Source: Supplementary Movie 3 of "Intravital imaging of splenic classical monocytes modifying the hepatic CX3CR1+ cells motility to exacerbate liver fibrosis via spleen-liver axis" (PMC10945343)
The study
The authors induce liver fibrosis in mice with repeated injections of carbon tetrachloride (CCl4), remove the spleen or do a sham operation, and film CX3CR1+ cells (mostly monocytes and macrophages) in the exposed liver of living, anaesthetised mice.

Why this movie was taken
It is part of a test of whether the time since splenectomy matters; this imaging was done 14 days after surgery. CX3CR1-GFP/+ transgenic mice, CCl4-treated. Left panel: sham surgery (CCl4+Sham). Right panel: spleen removed (CCl4+Spx). Green: CX3CR1-GFP cells. Red: hepatic vessels, labelled by injected anti-CD31 antibody (AF647). The yellow and orange objects are not explained. Spinning disk confocal, 20x/0.75 NA objective; 60 frames over about 20 min by the printed clock (about 20 s per frame). The panels show different animals. Scale bar 50 µm.

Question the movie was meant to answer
How do CX3CR1-GFP cells and their processes move in the fibrotic liver, within and outside vessels, and does this differ or not between sham-operated and splenectomised mice at this time?

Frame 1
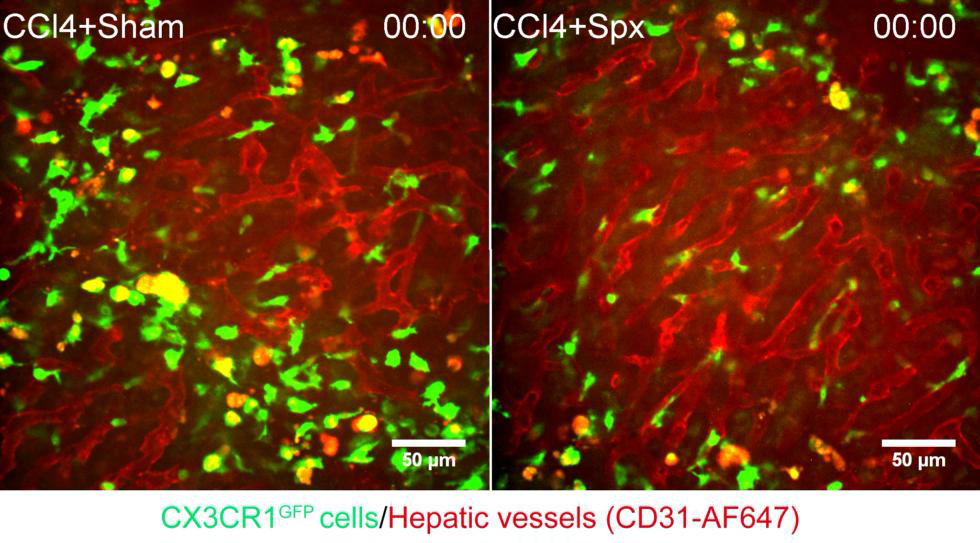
This is fibrotic liver in two living mice. CD31 antibody outlines the endothelium of branching sinusoids, which carry blood between plates of hepatocytes, seen here only as dim unlabelled parenchyma. CX3CR1-GFP reports mostly monocytes and the macrophages they become. In other work, CCl4 is activated by hepatocyte CYP2E1 and kills cells mainly around central veins. Monocytes are recruited to this damage and can promote scarring or, after changing phenotype, help resolve it. The spleen stores monocytes, so the experiment asks whether, 14 days after its removal, these cells still patrol, crawl or probe tissue in the same way.

At the start, the sham liver holds dense clusters of GFP cells flanking a sparser, sinusoid-rich region; these may be injury or scar zones, though no collagen label confirms it. Many cells are compact or irregular, and some extend branches, a shape suited to tissue sampling. In the splenectomised liver, GFP cells look fewer in this field, and several are slender and aligned with the sinusoids, so they may lie inside or against them. Round bodies bright in both channels are probably autofluorescent, debris-laden macrophages, but remain unidentified. One field per animal cannot attribute the difference in density to splenectomy, and motility cannot yet be judged.

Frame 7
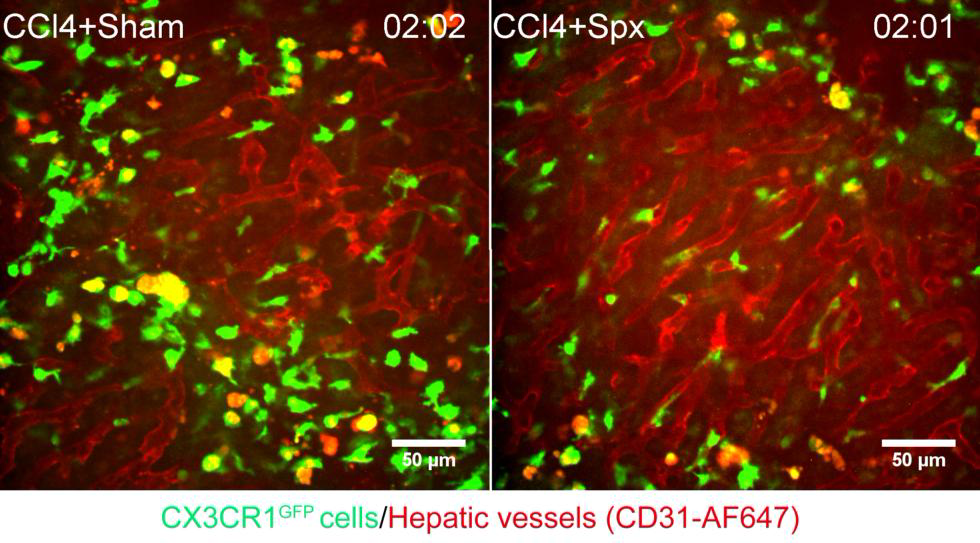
Most CX3CR1-GFP cells hold their positions in both livers over these two minutes, as expected of tissue-settled macrophages or firmly adherent monocytes, while a minority migrate. In the sham liver, one slender cell in the sinusoid-rich region slides about 12 µm along its long axis, roughly 6 µm/min. That is far slower than blood flow, so the cell is crawling, probably by integrin adhesion and actin-driven traction. It may be inside a sinusoid, but CD31 is too faint around it to place it. At the outer edge of the dense cluster, two compact cells now lie where one was visible, so another has moved into view or into the focal plane.

Branched cells in the sham liver keep their bodies anchored with only slight changes in their processes. In the splenectomised liver, the slender cells aligned with sinusoids barely move, so their shape alone does not show patrolling. Two minutes in one animal each cannot establish a difference.

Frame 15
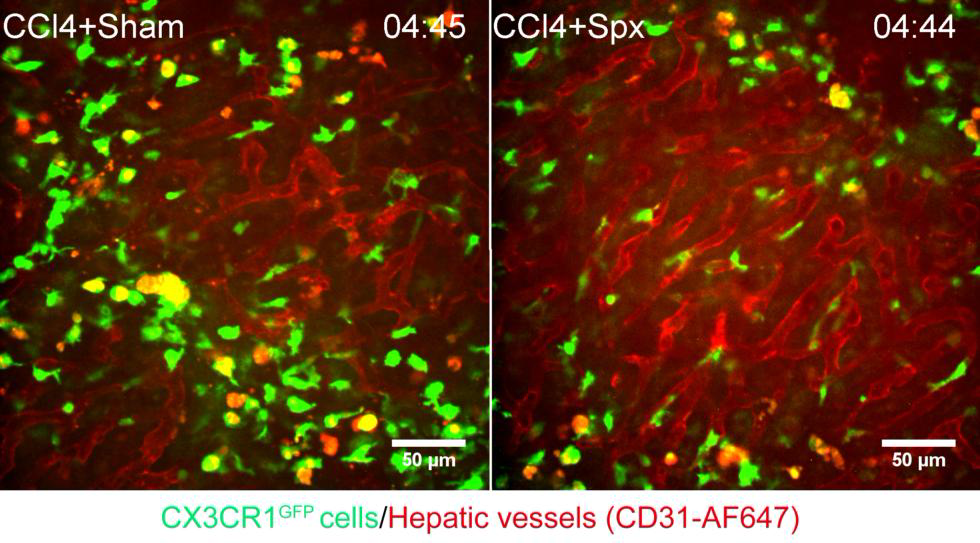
A brief visitor separates blood-borne from crawling behaviour in the sham liver. At 03:23 a compact GFP cell appears on a CD31-outlined sinusoid that was empty at 03:03; at 03:44 a smaller, dimmer signal lies about 18 µm away, and it is then lost. If this is one cell, it covered roughly 50 µm/min, too fast for typical crawling yet far slower than free flow. It was probably a monocyte tethering intermittently to endothelium, although a change of focal depth could also explain it. Another round cell, about 8 µm across, arrives among sinusoids at 02:42 and stays, so arrest can last minutes. The slender crawler pauses, then advances and becomes a teardrop with a broader leading end, and the paired compact cells at the cluster edge come to rest against a branched cell.

The splenectomised liver also contains migrating cells. One enters from the field edge at about 02:42 and crawls along a cluster of GFP cells at 8-9 µm/min, its body trailing behind a thin leading process. A cell at the end of a slender sinusoid-aligned group also elongates forward by about 7 µm. Most others stay in place.

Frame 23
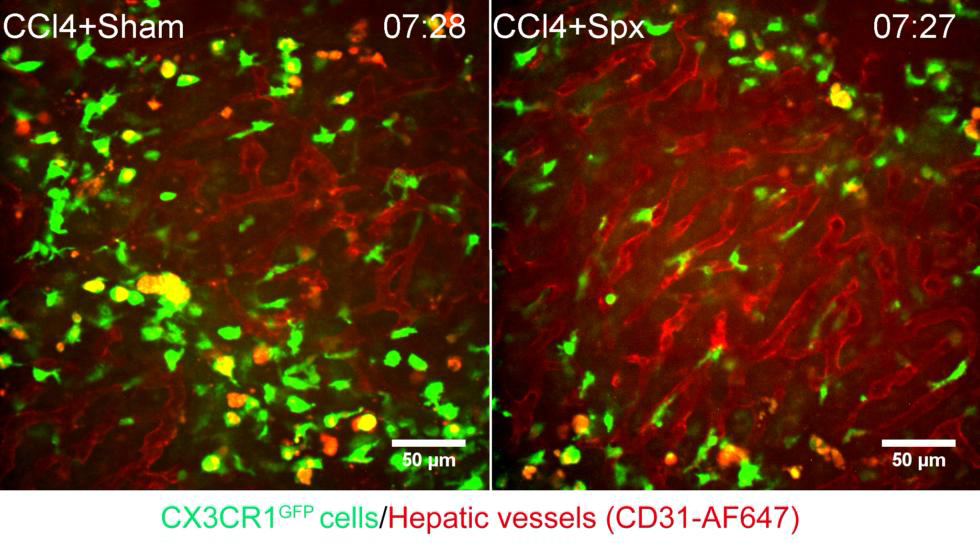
Several adherent cells let go in the sham liver over this interval. The round cells that had come to rest against the process of a branched cell below the dense column go one by one: a third joins at 05:25 and is missing 20 s later, one remains at 07:07, and none is left at 07:28. The branched cell beneath keeps its fine processes, so this is departure of loosely held cells from a settled one, not a single cell changing shape. A round cell lying among sinusoids since 02:42 is likewise gone 20 s after 04:45. Abrupt losses fit detachment into flow, or movement out of the focal plane. Within the column itself, a bulky mass draws out along the column and puts out short lateral processes, probably by actin remodelling. The slender crawler advances only about 5 µm and shortens to an oval.

In the splenectomised liver, the cell that entered from the field edge keeps crawling, covering about 24 µm at roughly 9 µm/min with rounded, crescent and branched shapes in turn. That is within the range of monocytes crawling in liver sinusoids (2-21 µm/min, PMC4072804), although no vessel wall places it. A sinusoid-aligned cell near the field centre broadens along its vessel; most others stay anchored.

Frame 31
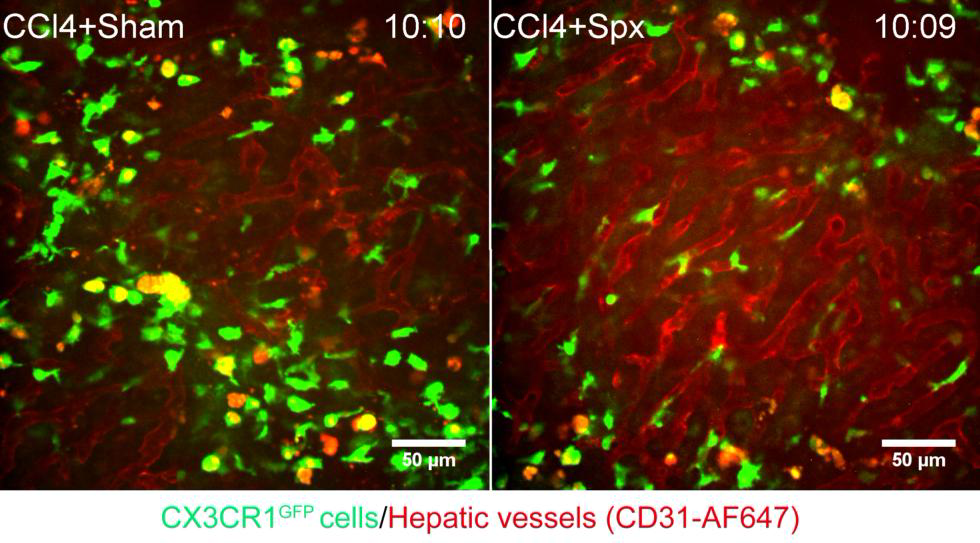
The sham crawler probably loses its grip and leaves. It first resumes crawling, moving about 8 µm toward the dense cell column by 08:49 (roughly 6 µm/min) while it rounds up to a body about 8 µm across. At 09:09 it is missing from that spot, and a round GFP body of the same size lies about 30 µm away in nearly the opposite direction; 20 s later that too is gone. If this is one cell, it jumped at about 90 µm/min or more, which fits loss of integrin adhesion and release into sinusoidal flow. The crawler could also have left the focal plane while a different cell passed, and CD31 is too faint here to show a vessel wall. The sham column keeps changing contour as a nearly continuous chain.

In the splenectomised liver, the migrating cell slows and settles beside the cluster: it covers less than 10 µm, half of that by 08:28, and becomes a compact body that barely moves afterwards. Crawling thus gives way to stable adhesion within one cell's track, as expected of a monocyte arresting, though what holds it is not shown. Most sinusoid-aligned cells there stay anchored.

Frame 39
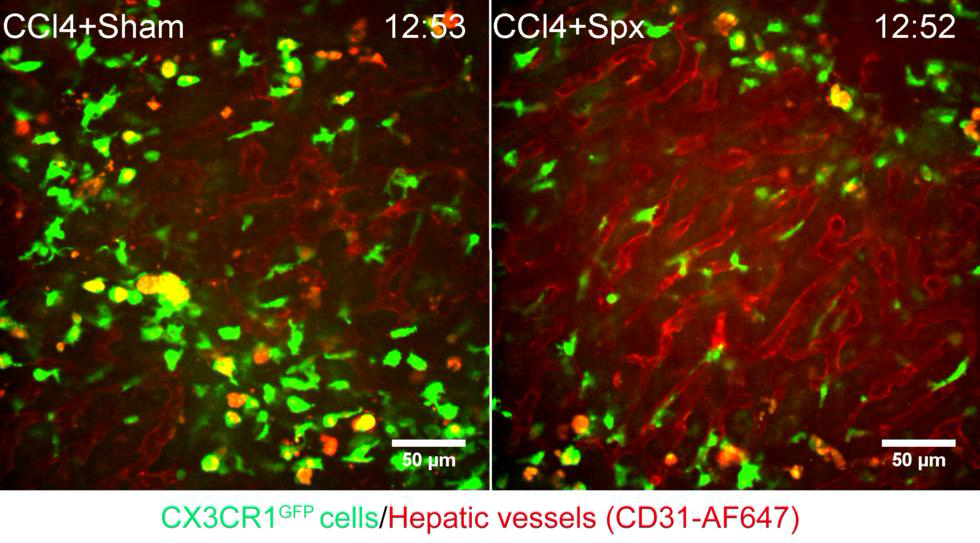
The dense sham column comes apart into two settled masses. By 10:51 a gap has opened in the middle of the chain, and it persists at 12:53 while both masses keep their places, so the cells between them have probably drawn back or redirected actin-supported processes; a small change of depth could also open such a gap. The branched cell on the opposite flank keeps its body and much of its arbor. Traffic continues around these settled cells: at 11:32 and 11:52 a round GFP body appears at two spots about 22 µm apart near the top of the column, then is gone.

The splenectomised liver now also receives fast arrivals. A GFP cell appears at 10:29 about 27 µm from the crawler that had settled beside a cluster; a dimmer signal lies closer 20 s later and rests against the settled cell by 11:51, which stretches toward it. Another round cell about 7 µm across stays near the field edge from 11:30 to 12:32. Most sinusoid-aligned cells keep their places. Monocytes patrolling liver sinusoids average 7 µm/min (PMC4072804) and would have travelled about 90 µm by now, so these are probably firmly adherent or settled cells.

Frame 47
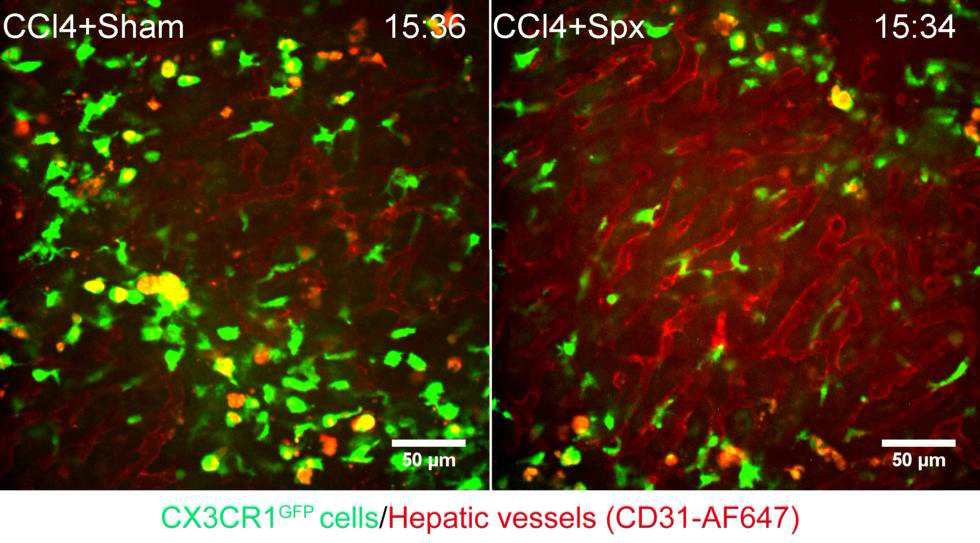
Probing without travel dominates both livers, and its clearest examples are in the splenectomised one. There, the former crawler beside the cluster bends from a rod into a C-shape around a small GFP-free space between about 13:50 and 15:34. A cell wrapping a neighbour, a vessel or debris would look like this, but no cargo is resolved, so engulfment is only a guess. Nearby, a cell that had come into view early on has edged to within a few micrometres of a body bright in both channels, at little more than 1 µm/min. Near the field centre, a sinusoid-aligned cell extends a side process toward a second GFP cell across the space between two vessels and narrows the gap. Most of its neighbours hold their places.

In the sham liver, a small GFP cell among the sinusoids narrows from a short oval to a slender, slightly curved body by about 14:15 with almost no displacement, and an elongated cell holds a thin process toward a round body bright in both channels. A round cell crosses about 15 µm at a sinusoid-rich site and is gone by 14:15; a round cell had also arrested there earlier. The two column masses stay apart and in place.

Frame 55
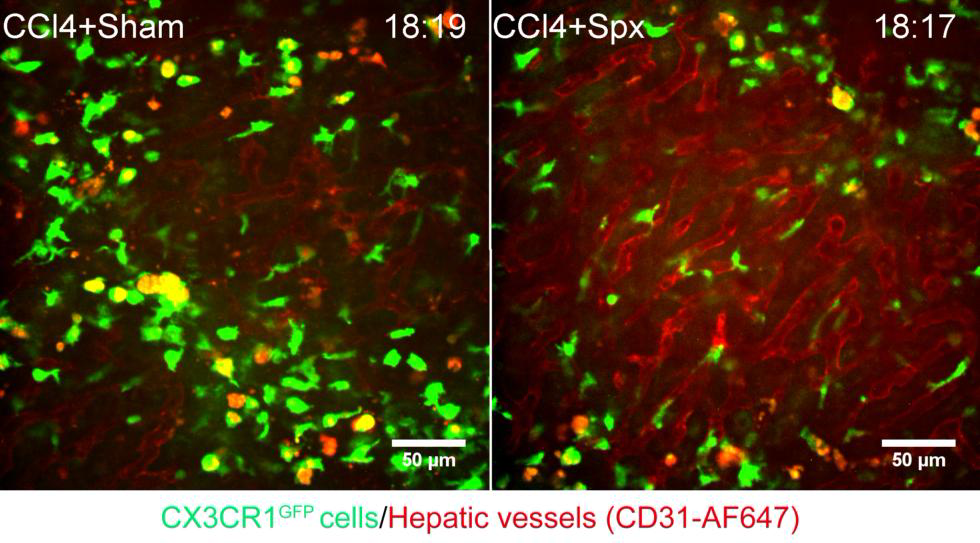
Blood-borne cells still appear briefly among the settled population, now in both livers. In the sham liver, a round GFP cell about 8 µm across, close to monocyte size, sits just below the branched cell of the dense column at 16:37; it is absent 20 s before and after. At 18:19 a similar round cell appears against the tip of a short elongated cell near the large cluster bright in both channels, absent 20 s earlier. In the splenectomised liver, compact cells flash up near the upper clusters at 16:36 and, more weakly, at 17:57, each in one frame only. Such abrupt arrivals outpace crawling and probably reflect monocytes carried by flow and catching briefly on endothelium; movement through the focal plane could look alike, and no vessel wall is resolved at these spots.

The splenectomised liver's settled cells also keep working. The C-shaped cell draws its arms in and is compact again by about 17:16. The cell that had been edging toward the body bright in both channels meets its end between about 16:36 and 17:36 and stretches along it, as a macrophage sampling debris might, though the contact is seen only in projection. Brief visitors occur in both animals, so they do not mark the surgery.

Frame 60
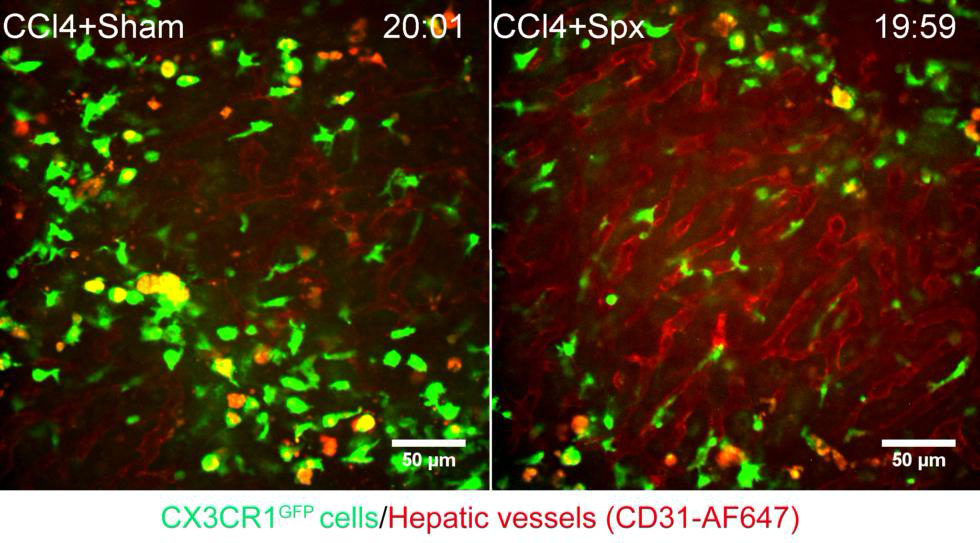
Brief contacts by round, probably blood-borne cells continue in both livers to the end. In the sham liver, the cell touching the elongated neighbour at 18:19 is gone by 18:40 while that neighbour keeps its form, which favours a separate passing cell over a swollen process. At the field edge beside the dense column a round cell enters at about 18:40, a second overlaps it at 19:41, and one remains at 20:01. Round cells have come and gone at this same spot since the start, so it is probably a place where a vessel delivers and briefly holds monocytes. Another round cell, about 7 µm across, brightens beside an oval cell in the large cluster from 19:00 and stays; its gradual appearance fits a cell rising into focus as well as one arriving.

In the splenectomised liver, a compact cell is visible near the upper cluster at 18:58 only, and another emerges beside a lower cluster, crawls about 11 µm at 6-7 µm/min while it brightens, and puts out a tip by 19:59. Settled cells in both livers remain anchored, so rare crawlers and passing cells move among a majority that stays. One field per animal cannot show whether their frequency differs after surgery.

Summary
In fibrotic liver, monocytes can arrive by blood, adhere to sinusoidal endothelium and become macrophages that sample tissue and influence scarring. Here, most CX3CR1-GFP cells in both animals kept their bodies in place for 20 minutes, as expected of settled or firmly adherent cells, while a few crawled and others passed through.

In the sham liver, a slender cell crawled in bouts at about 6 µm/min and disappeared by 09:09, possibly released into flow. Round cells collected against a branched cell below the dense column and were gone by 07:28; others came to the same spot at 16:37 and from 18:40. The column, reshaping from the start, parted into two settled masses by 10:51. Round cells, probably monocytes, appeared elsewhere at 02:42, 03:23, 11:32, 12:53 and 18:19 for times from under a minute to about two minutes.

In the splenectomised liver, a cell entered at 02:42, crawled about 40 µm at roughly 6-9 µm/min, settled by about 08:30, met a second arrival by 11:51 and bent into a C-shape before rounding up. Another slowly approached and met a body bright in both channels at about 17:00, and a late crawler emerged near 18:20. Brief visitors appeared at 10:29, 11:30, 16:36, 17:57 and 18:58.

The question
The movie answers this partly. In both livers most cells stay put, some reshape their processes, a few crawl at similar speeds and some round cells appear for seconds to minutes; no behaviour seen here is confined to one animal. Comparing 02:42 with 08:28 in the splenectomised liver, and 00:00 with 08:49 in the sham liver, shows the crawling. The sham field holds more GFP cells (roughly 80 against 50 objects), so similar behaviour can still give more events there.

Position relative to vessels is poorly resolved: CD31 is faint around many moving cells and fades further in the sham liver. One field per animal cannot establish equality or a splenectomy effect.

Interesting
1. Most sinusoid-aligned cells in the splenectomised liver do not patrol, although Ly6C-low monocytes crawl in healthy liver sinusoids at about 7 µm/min (PMC4072804). Kupffer cells carry little CX3CR1 (PMC6759814), so these are more likely monocyte-derived macrophages or arrested monocytes. I am confident they mostly stay put, but not of their identity. Staining for F4/80, CLEC4F and Ly6C, with a plasma tracer to mark lumens, would identify and place them.

2. Round visitors return to the same sites in the sham liver, and in the splenectomised liver a crawler settles and is joined by another cell. This could reflect preferred adhesive sites on endothelium. I am moderately sure that the visitors are blood-borne, since focal drift could mimic some visits. Faster z-stacks, transferred labelled monocytes and integrin blockade would test this in several animals.

3. Bodies bright in both channels sit immobile in or beside GFP cell clusters in both livers, and one GFP cell in the splenectomised liver reaches such a body and stretches along it. They may be macrophages loaded with autofluorescent ceroid or lipofuscin from dead hepatocytes. Their persistence is clear; their identity, and whether the contact is uptake of debris, are guesses. Spectral imaging without antibody, GFP-negative controls and staining for CD68 and lipid pigment would test it.

